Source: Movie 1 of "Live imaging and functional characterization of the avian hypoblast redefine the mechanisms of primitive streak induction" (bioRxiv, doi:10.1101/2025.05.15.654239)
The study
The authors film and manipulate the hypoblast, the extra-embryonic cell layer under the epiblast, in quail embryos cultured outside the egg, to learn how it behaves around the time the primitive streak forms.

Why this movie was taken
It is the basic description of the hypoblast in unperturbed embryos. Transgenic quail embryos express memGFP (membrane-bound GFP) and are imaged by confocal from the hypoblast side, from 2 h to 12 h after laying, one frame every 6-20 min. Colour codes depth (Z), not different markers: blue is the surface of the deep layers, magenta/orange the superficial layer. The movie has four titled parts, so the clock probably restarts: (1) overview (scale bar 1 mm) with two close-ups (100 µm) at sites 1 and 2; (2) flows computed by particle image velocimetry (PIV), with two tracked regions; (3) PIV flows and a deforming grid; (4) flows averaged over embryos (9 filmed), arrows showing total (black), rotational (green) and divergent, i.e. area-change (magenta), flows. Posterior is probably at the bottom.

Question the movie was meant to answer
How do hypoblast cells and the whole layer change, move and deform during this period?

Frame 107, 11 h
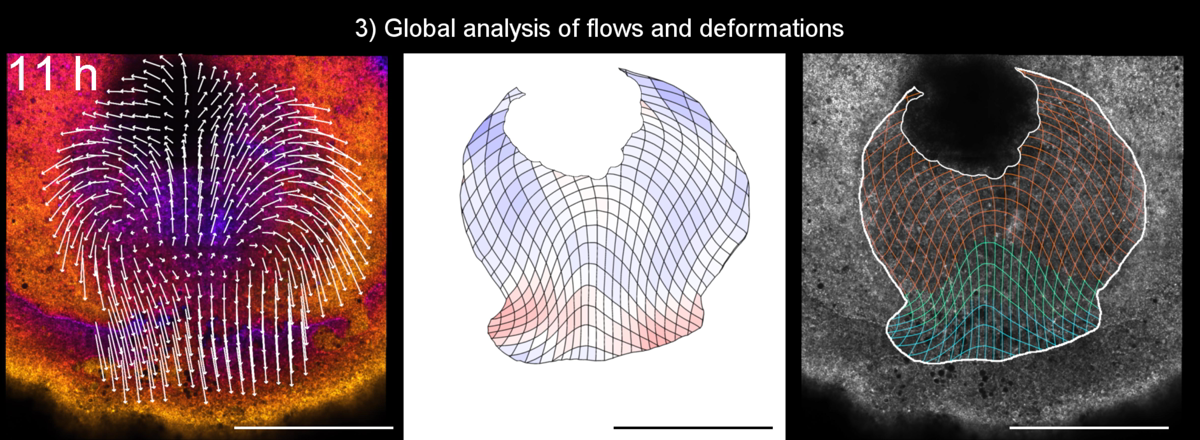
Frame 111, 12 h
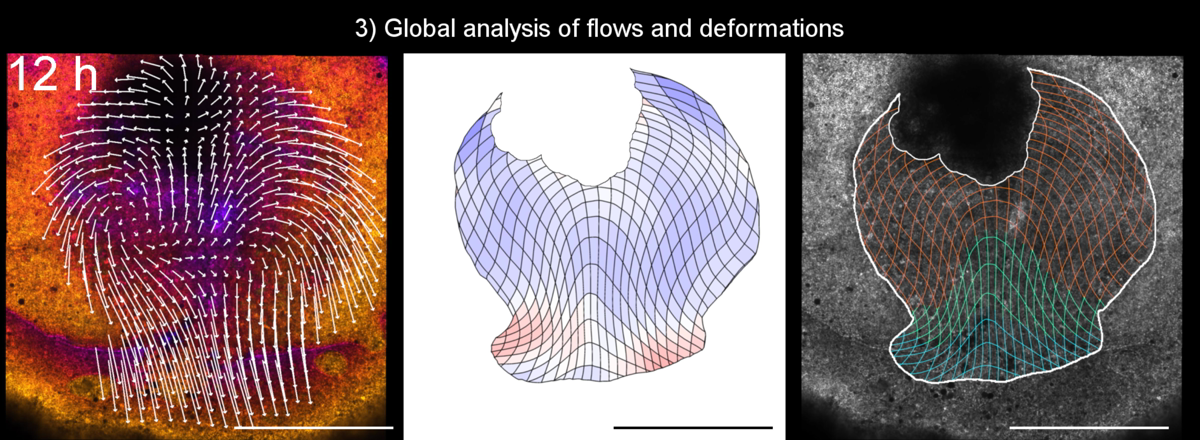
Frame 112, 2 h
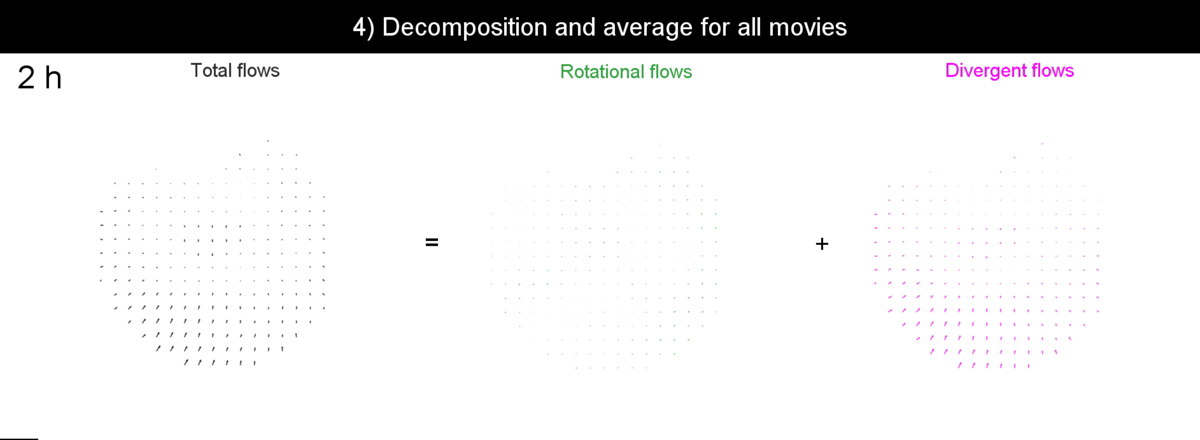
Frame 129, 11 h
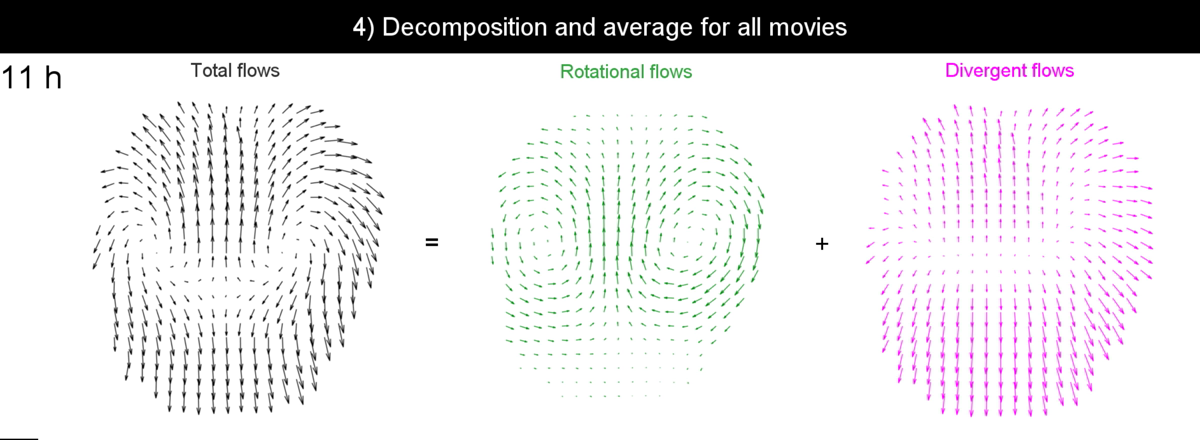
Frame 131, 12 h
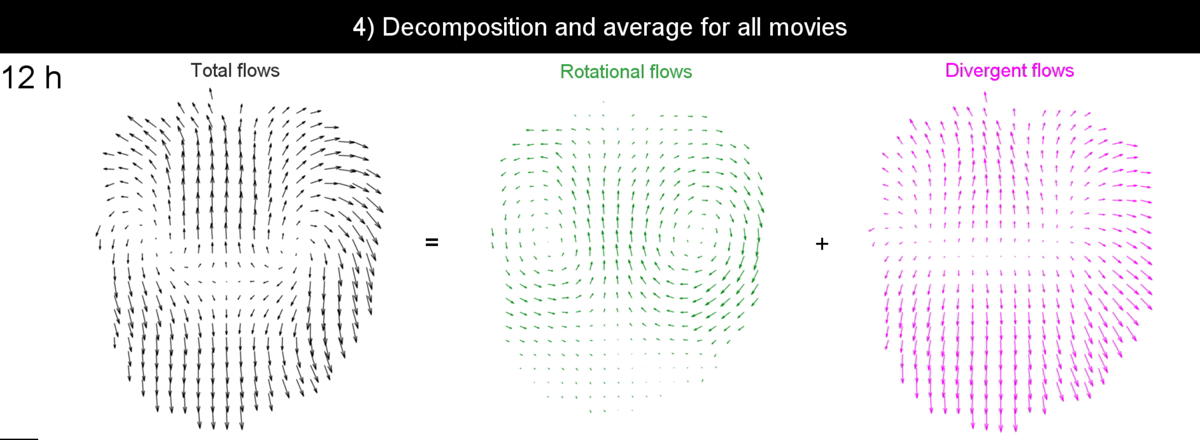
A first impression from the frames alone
The hypoblast moves in three separable phases (contraction, near-quiet interlude, rotation), with expansion added last. Seen: at 2 h the average motion is almost all divergent and inward posteriorly. By 4 h both components are weak. Rotation then rises, and divergent flow surges only around 9-10 h and stays strong while rotation wanes by 12 h. The single-embryo flow is also weak around 4-5 h. Inference: one engine should not produce a lull followed by components that rise and fall independently. Early contraction, epiblast-driven rotation and partly intrinsic spreading may be different processes. The cause of the early contraction is the least explained part.

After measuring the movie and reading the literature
Hypoblast's early squeeze may follow the whole embryo
In a filmed quail embryo the hypoblast first shrinks slightly, nearly stops, shrinks again as it starts to swirl, and finally spreads; its early shrinkage coincides with the embryo's rim pulling inward, and in the one other embryo where both layers were followed most of it was shared with the layer above.

What could not be tested comes first: no movie varies mounting time, the epiblast of the Movie 1 embryo is not measured separately, and only one of the nine averaged embryos is shown. The cause of the early contraction is therefore open.

The order of events is there, but less tidy than described. In the averaged maps the early flow is divergent and inward, strongest posteriorly at 2.5 h; signed divergence nears zero at 4.6-5.2 h. Rotation is almost absent to 3 h, climbs through the supposed quiet interval, peaks near 8.8 h and falls by about a third. Divergent flow surges after 8 h. In the single embryo, PIV that recovers synthetic strains well gives contraction at 2.7-4.4 h, zero at about 4.9 h, a second and larger contraction at 7.4 h as vortices start, and expansion from about 8-8.5 h. Thus expansion and rotation overlap, and the first half hour in this embryo is not contracting at all.

The hypoblast lies on an epiblast whose rim grips the vitelline membrane, so whole-disc motion must be considered first. In Movie 1 the rim moves about 110 µm inward by 4.2 h with negligible net tissue drift, pauses, retreats again and then advances. In Movie 4, the one movie with both layers tracked from 2 h, about two thirds of the early island contraction is present in the epiblast. These two embryos favour a shared contraction. Against a general rule, three of the four other discs filmed from 2 h lack an early burst, although two had surgery, and neither other unablated embryo shows a true lull. A residual 4-5% relative contraction is unexplained. Handling recoil and early posterior epiblast contraction are about equally likely; published chick work on edge cells re-attaching makes the first plausible, not shown.

That a single engine is insufficient for the later flow is the paper's own result: a filter abolishes hypoblast rotation in 7 of 7 and leaves a small expansion, and Fig 1E-E' contrasts 7-9 h with 10-12 h. The paper does not plot 2-4 h: its two-layer comparison starts at 4 h, Fig 4A and S5 are cumulative over 2-12 h, and the text checks-6 h free of major movement. Little is new beyond that description.

A deciding experiment: mount sibling embryos at 2 h and at 4 h and film rim and both layers. If contraction follows mounting, it is handling; if it follows age, it is development.

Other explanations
1. Normal early posterior epiblast contraction (about 40% as cause). For: posterior bias; Movie 4 and file07 control contract onward without a gap; the authors place the onset of primitive streak contraction at 4 h. Against: the burst decelerates before rotation rises, and the rim retracts with it.
2. Handling recoil (about 35% as cause). For: decelerating, embryo-wide including the rim; embryos imaged after collection, transfer and inversion. Against: no burst in file07 control, and the partial-ablation grid grows 1.6% by 3.5 h; mounting differs between set-ups.
3. Intrinsic hypoblast contraction with epithelialisation (about 15% for a real minor part). For: 4-5% relative contraction in Movie 4. Against: n = 1 chimera; it drifts on to about 6.5 h, not confined to the early phase.
4. Imaging artefact (about 5%). For: 77 µm/h rigid jump between frames 1 and 2; mean intensity 155 to 130. Against: contraction is measured after the jump, CIs exclude zero from 2.7 to 4.4 h, and the PIV control gives no false divergence.
5. Averaging of unsynchronised embryos: cannot make the single-embryo lull, but does blur the averaged timing; only spatial alignment of these films is described.

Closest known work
Nearest is the source preprint: passive rotation plus intrinsic expansion, plotted in that order.
PMC12137940 (opened in excerpts): chick; embryo size set by epiboly against myosin contraction, shape by intercalation. Same: area change and flow are separable and the rim matters. Differs: not hypoblast; no early contraction and lull in passages read.
PMC11424473 (opened in excerpts): quail epiblast; graded margin contraction drives rotation, area change entered separately. Differs: no hypoblast flow, time counted from motion onset.
PMC9490332 (opened in excerpts): chick HH6; edge cells detached from the membrane round up and mostly flatten again 2 h after replacement. Same: possible re-gripping time. Differs: later stage, no early area measurement in passages read.
PMC13547755: abstract opening only.
Left as new: only a description, from 1 single embryo plus the unplotted average, that rim and hypoblast contract, pause and contract again before expansion.

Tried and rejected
- Arrow ink alone lacks sign; signed displacement used instead. A first version with per-panel lattice spacing gave false divergence in the rotational panel and was discarded.
- Signed arrows after 8.3 h not used (overlap).
- First rim trace saturated at the crop; redone and checked against tissue drift.
- Full hypoblast ablation: disc grows from the start (+10% by 4 h). Read naively this would support a hypoblast-driven contraction; surgery, smaller starting size and absent streak confound it, so it is not used either way.
- Movie 4 epiblast flow tracking agrees with the authors' subtraction at 4.3 h (0.949 against 0.954) but not late, so late values are not used.
- My first draft put handling recoil at about 70%; lowered because 3 of 4 other discs lack the burst.

